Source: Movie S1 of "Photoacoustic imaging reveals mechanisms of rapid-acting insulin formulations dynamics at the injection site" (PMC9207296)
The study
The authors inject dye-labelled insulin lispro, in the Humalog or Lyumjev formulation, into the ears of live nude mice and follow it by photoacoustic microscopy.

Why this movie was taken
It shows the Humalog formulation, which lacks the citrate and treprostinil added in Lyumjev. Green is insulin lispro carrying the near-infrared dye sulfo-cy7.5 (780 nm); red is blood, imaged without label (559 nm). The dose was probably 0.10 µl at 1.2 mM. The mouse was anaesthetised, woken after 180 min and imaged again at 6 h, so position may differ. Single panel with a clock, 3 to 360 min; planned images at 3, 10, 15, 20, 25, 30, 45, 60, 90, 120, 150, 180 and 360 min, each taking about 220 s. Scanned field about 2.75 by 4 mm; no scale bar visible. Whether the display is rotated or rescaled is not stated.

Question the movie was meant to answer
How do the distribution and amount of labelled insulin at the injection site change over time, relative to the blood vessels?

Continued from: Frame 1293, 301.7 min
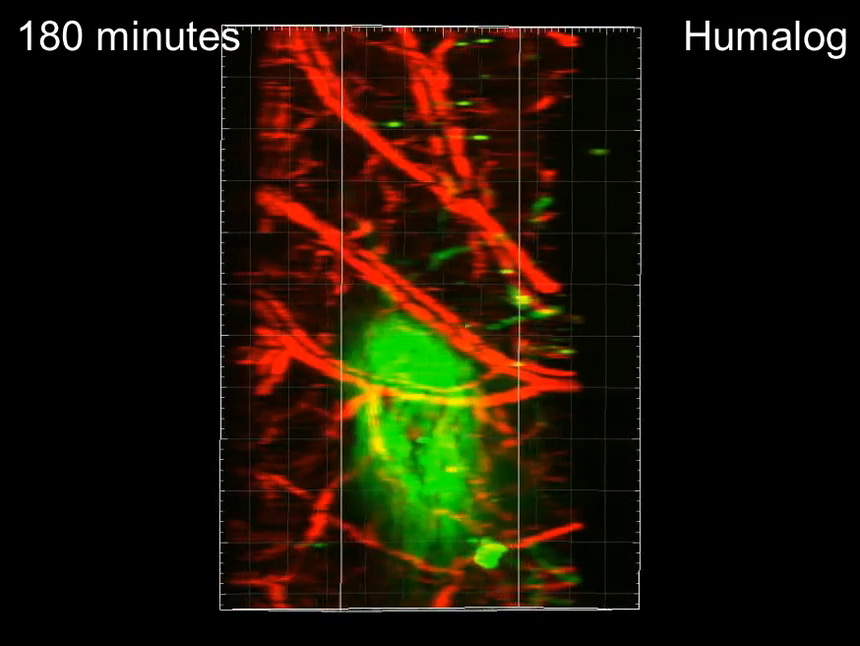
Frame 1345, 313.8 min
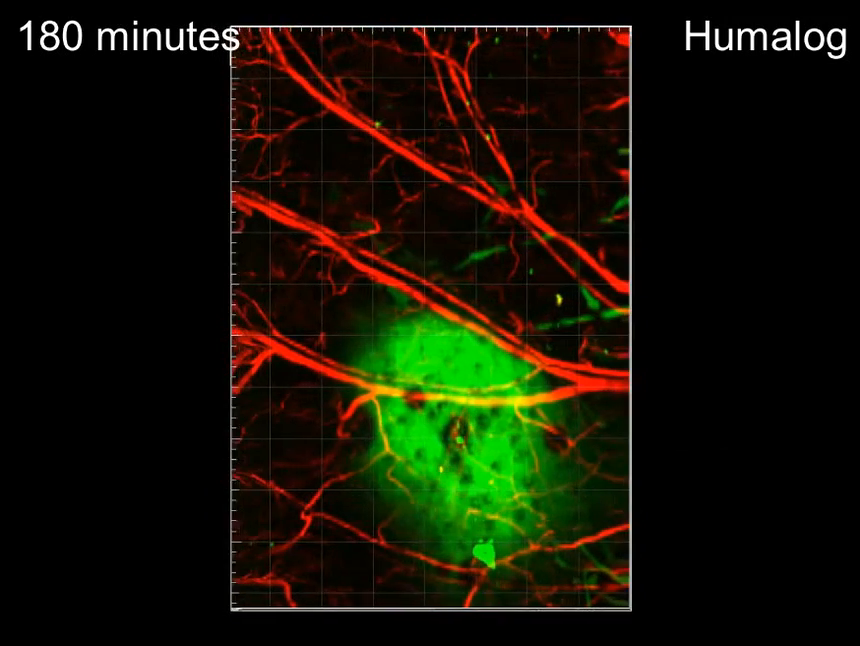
The clock stays at 180 min while the reconstruction opens from oblique to face-on, so the depot's apparent broadening is not spread of lispro. The face-on view shows that the ear still holds a broad interstitial pool with a hazy margin. Compared face-on with 3 min, the narrow lower lobe is about 60% wider at its middle, as slow diffusion and fluid spread through the matrix would produce.

The probable lymphatics between the large vessels are faint, separated segments carrying less than a third of their 3 min signal, a little weaker than at 150 min. Those flanking the lower lobe are fainter still, although the fine haemoglobin-filled branches beside them remain visible. Continued drainage or weak refilling from the depot fits this better than loss of focus.

Branches of the large vessel pair run across the lower lobe, keeping exchange surface close to the remaining lispro. The lispro-poor gap keeps its haemoglobin-bearing rim and central dye spot, favouring a fixed structure such as a follicle or a vessel-carrying hole in the cartilage, though a small bleed remains possible.

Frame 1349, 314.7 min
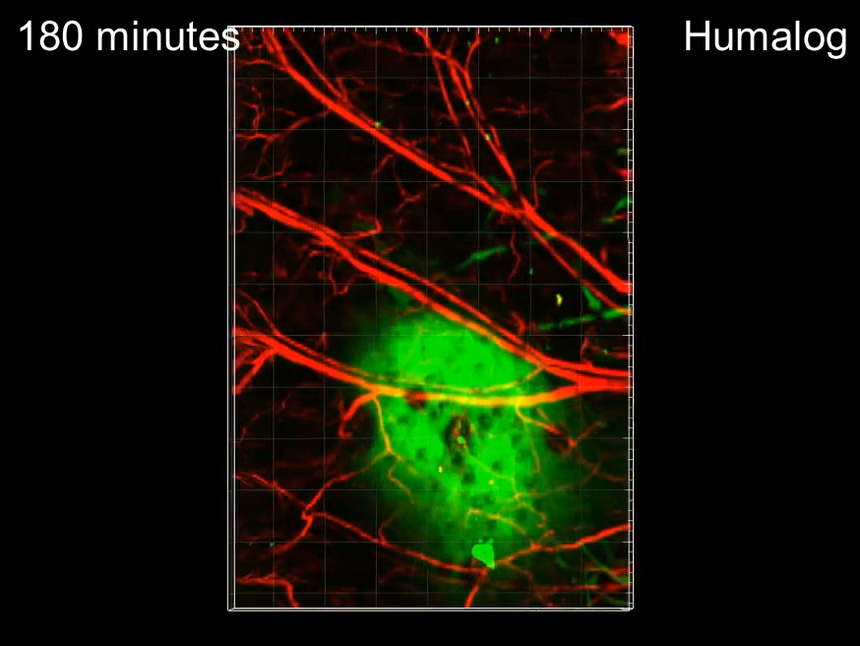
The ear shows no resolvable change in its lispro pool here: the clock stays at 180 min and the reconstruction only begins to turn, so the interval gives no new clearance rate. The depot keeps its dense upper lobe, patchy lower lobe and hazy margin, and the probable lymphatics remain separate segments.

This nearly unchanged face-on view does help show where the lispro is not. The large vessel crossing the depot carries overlapping dye signal along most of its path, but loses it at one round, lispro-poor spot while still showing haemoglobin. Dye filling the lumen should continue through that spot, so the overlap elsewhere probably comes from interstitial lispro above or below the vessel. The haemoglobin signal also looks dimmer there, so an overlying follicle or other structure could be masking both signals. Absorbed lispro would in any case probably be diluted by blood flow below detection.

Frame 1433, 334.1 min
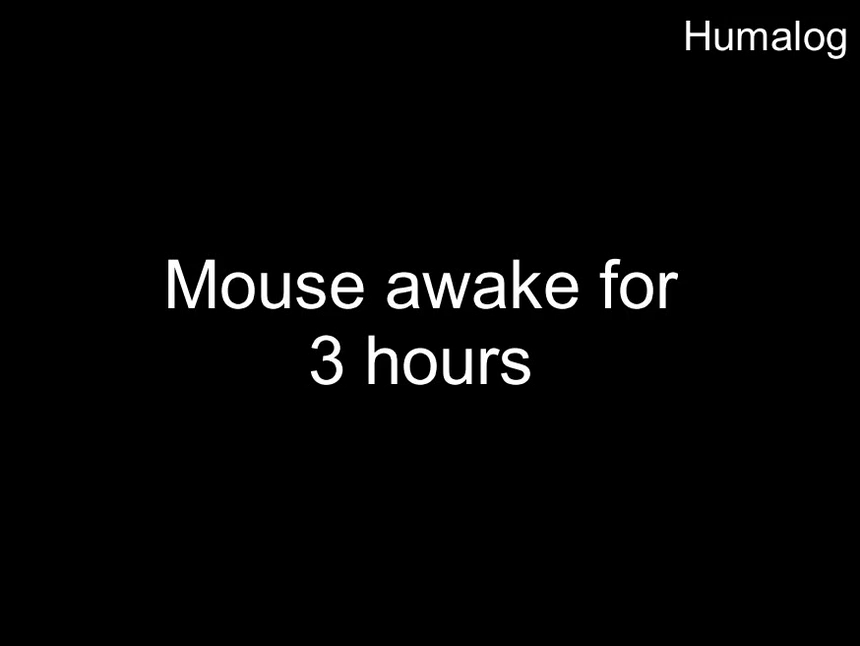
The mouse now wakes and spends three hours off the microscope, so this interval shows almost no tissue and cannot reveal how fast lispro leaves the ear or by which route. The last view, at 180 min, still held a broad interstitial depot, so much of the visible dye was left to clear after waking.

Waking changes the conditions for uptake. In other work, isoflurane can inhibit lymphatic contraction in mice [PMC13568506], and dye-labelled antibody that stayed in mouse ear lymphatics under anaesthesia was gone after the animals had moved about awake [PMC9534965]. An awake animal could therefore empty the remaining channels faster, although skin vessels may also constrict once an anaesthetic that dilates them wears off. The pattern described so far applies to an anaesthetised mouse and should not be taken as the formulation's intrinsic rate.

Any difference at 360 min will combine elapsed time, waking and repositioning. Grooming might also remove the tip patch if that dye lies on the skin.

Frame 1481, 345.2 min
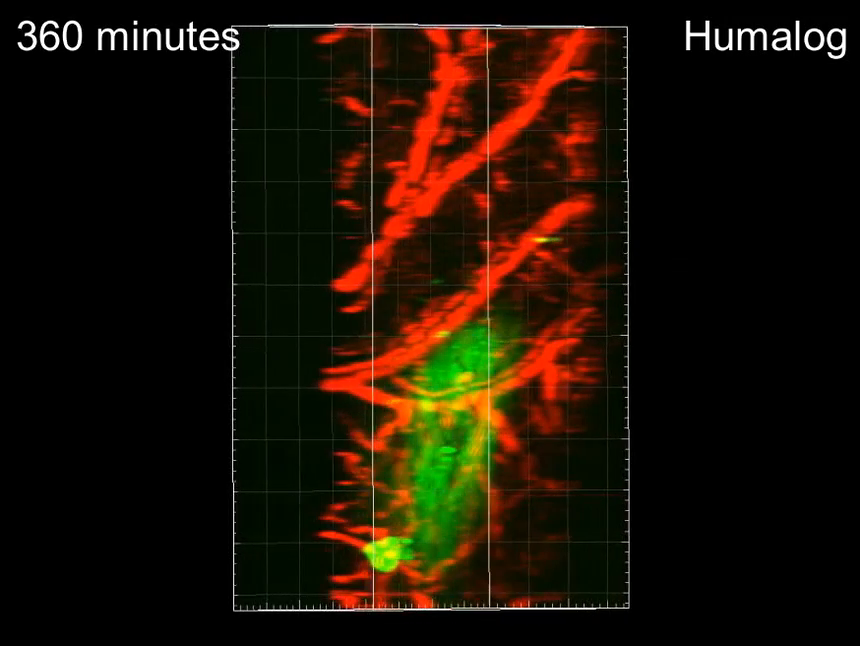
By 360 min on the clock the ear has cleared much more of its lispro, yet a reduced pool remains, so clearance is incomplete six hours after injection. Edge-on, that pool is a thin layer on the face of the vessel bed away from the tip patch, and the former bulge no longer holds a visible rim. Obliquely, the depot looks fainter and narrower than at 180 min, with haemoglobin-filled branches crossing it, so absorption can continue. The lingering dye may include lispro bound to matrix, taken up by cells or degraded, rather than only absorbable insulin.

The probable lymphatics are no longer visible even as fragments, which suggests that they drained and the weaker depot no longer refills them; waking may have helped, though repositioning and sensitivity could contribute. The tip patch survives, compact and outside the vessels, so grooming did not remove it. This favours dye trapped in the needle track or superficial skin over loosely leaked fluid.

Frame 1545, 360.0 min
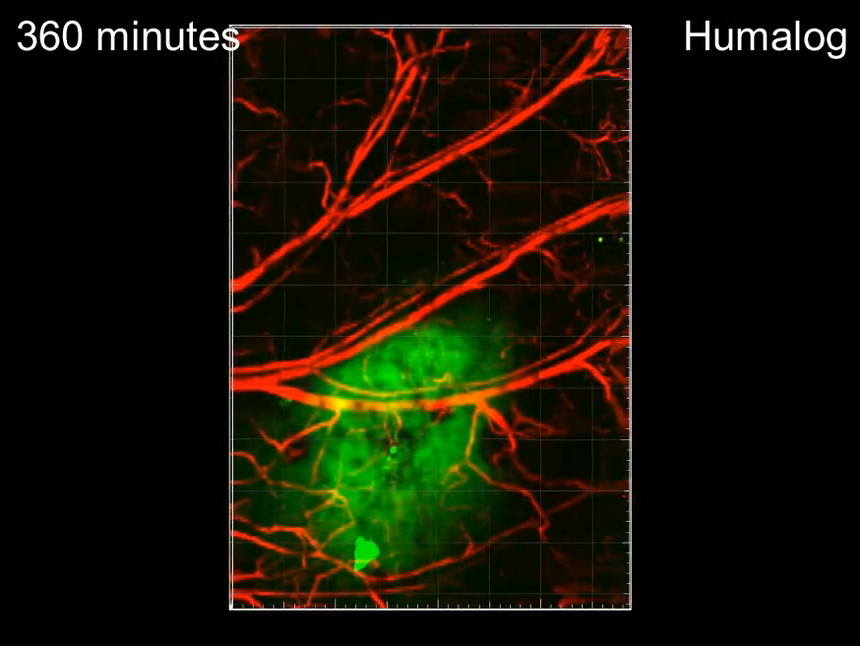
The ear still holds lispro dye across a broad area at six hours, so clearance has thinned the depot more than it has shrunk its footprint. The clock stays at 360 min while the view opens to face-on, and both lobes regain their width; the narrowing I described in the last note was therefore mostly the oblique angle. All parts of the pool are about a third dimmer than at 180 min, which fits loss throughout, with diffusion blurring the margin, better than retreat from the edges. The display's background is raised at this time, so the true loss could be larger.

Face-on, no dye-filled channels remain between the large vessels, which strengthens the case that the probable lymphatics have emptied below detection. Fine haemoglobin-filled branches are distinct across the lower lobe, so exchange surface persists beside the remaining pool. Some branches outside the depot also look stronger than at 180 min and others weaker, so repositioning and focus probably matter more than less masking by dye. What lingers is probably held by slow release, matrix or cartilage binding, or cell uptake, since the label cannot distinguish intact insulin.

The lispro-poor gap keeps its dye spots and the tip patch stays compact, fitting fixed structures that exchange little with the depot.

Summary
Injected lispro forms an interstitial depot that drains as its hexamers dissociate into smaller units that diffuse through the matrix and enter capillaries. Dissociation and absorption are known from other work, not visible here. From 3 min lispro lay on both faces of the vessel layer, as a thick bulge and a thinner sheet, and filled branching, haemoglobin-free channels, probably initial lymphatics. Over the first 30 min the upper lobe and the sheet brightened while the lower lobe dimmed, and a haemoglobin gap in a bordering vessel closed. Between 30 and 90 min the bulge lost over half its signal, while the sheet stayed bright to 180 min. The narrow lower lobe widened by about 60% by 180 min. The channels faded from the start, to about half by 60 min and under a third by 180 min, and were gone at 360 min. After waking, the depot was about a third dimmer but still broad. The large vessels never clearly widened.

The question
The movie answers partly. Distribution is clear: lispro starts in a depot across a large vessel pair, on both faces of the vessel layer and in separate channels; it leaves the bulge and channels first and remains longest in the far sheet. The amount clearly falls in the bulge after 30 min, in the channels throughout and in the whole depot between 180 and 360 min. No overall rate can be read, because bright regions saturate, the display background rises with time, and dye absorption can change with its surroundings [PMC10704085]; waking and repositioning intervene before 360 min. Overlap with large vessels is probably projection, so entry into blood is not shown. The study's Lyumjev movie shows the same fading bulge and persistent sheet, but no comparable channels; one animal per formulation cannot reveal the effect of citrate or treprostinil.

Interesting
1. The dye-filled channels fade steadily and vanish before the depot does. An antibody with the same dye lost only about 20% from ear lymphatics in 3 h under anaesthesia [PMC9534965], so here lispro may drain, or leave through the walls, faster. I am confident they are not blood vessels, and fairly confident that they are lymphatics. Test: a lymphatic reporter, lower injection volumes and lymph-node dye measurements.

2. One vessel bordering the depot lacks haemoglobin signal over a short stretch at 3 min; the gap shrinks at each time point and is closed by 30 min. Injected fluid may briefly compress it, slowing early uptake; a change of depth could also explain it. Confidence is moderate. Test: Doppler flow imaging with saline injections of graded volume.

3. The far sheet keeps its dye while the bulge empties, and it contains lispro-poor holes that carry haemoglobin signal. The mouse ear has a central cartilage sheet pierced by vessel-carrying holes [PMC11883244], so the sheet could be lispro held in or on cartilage; poorly drained skin on the far side, or saturation hiding loss, could also explain it. Confidence is low. Test: histology of the dye against a cartilage stain, and injections from the opposite face.

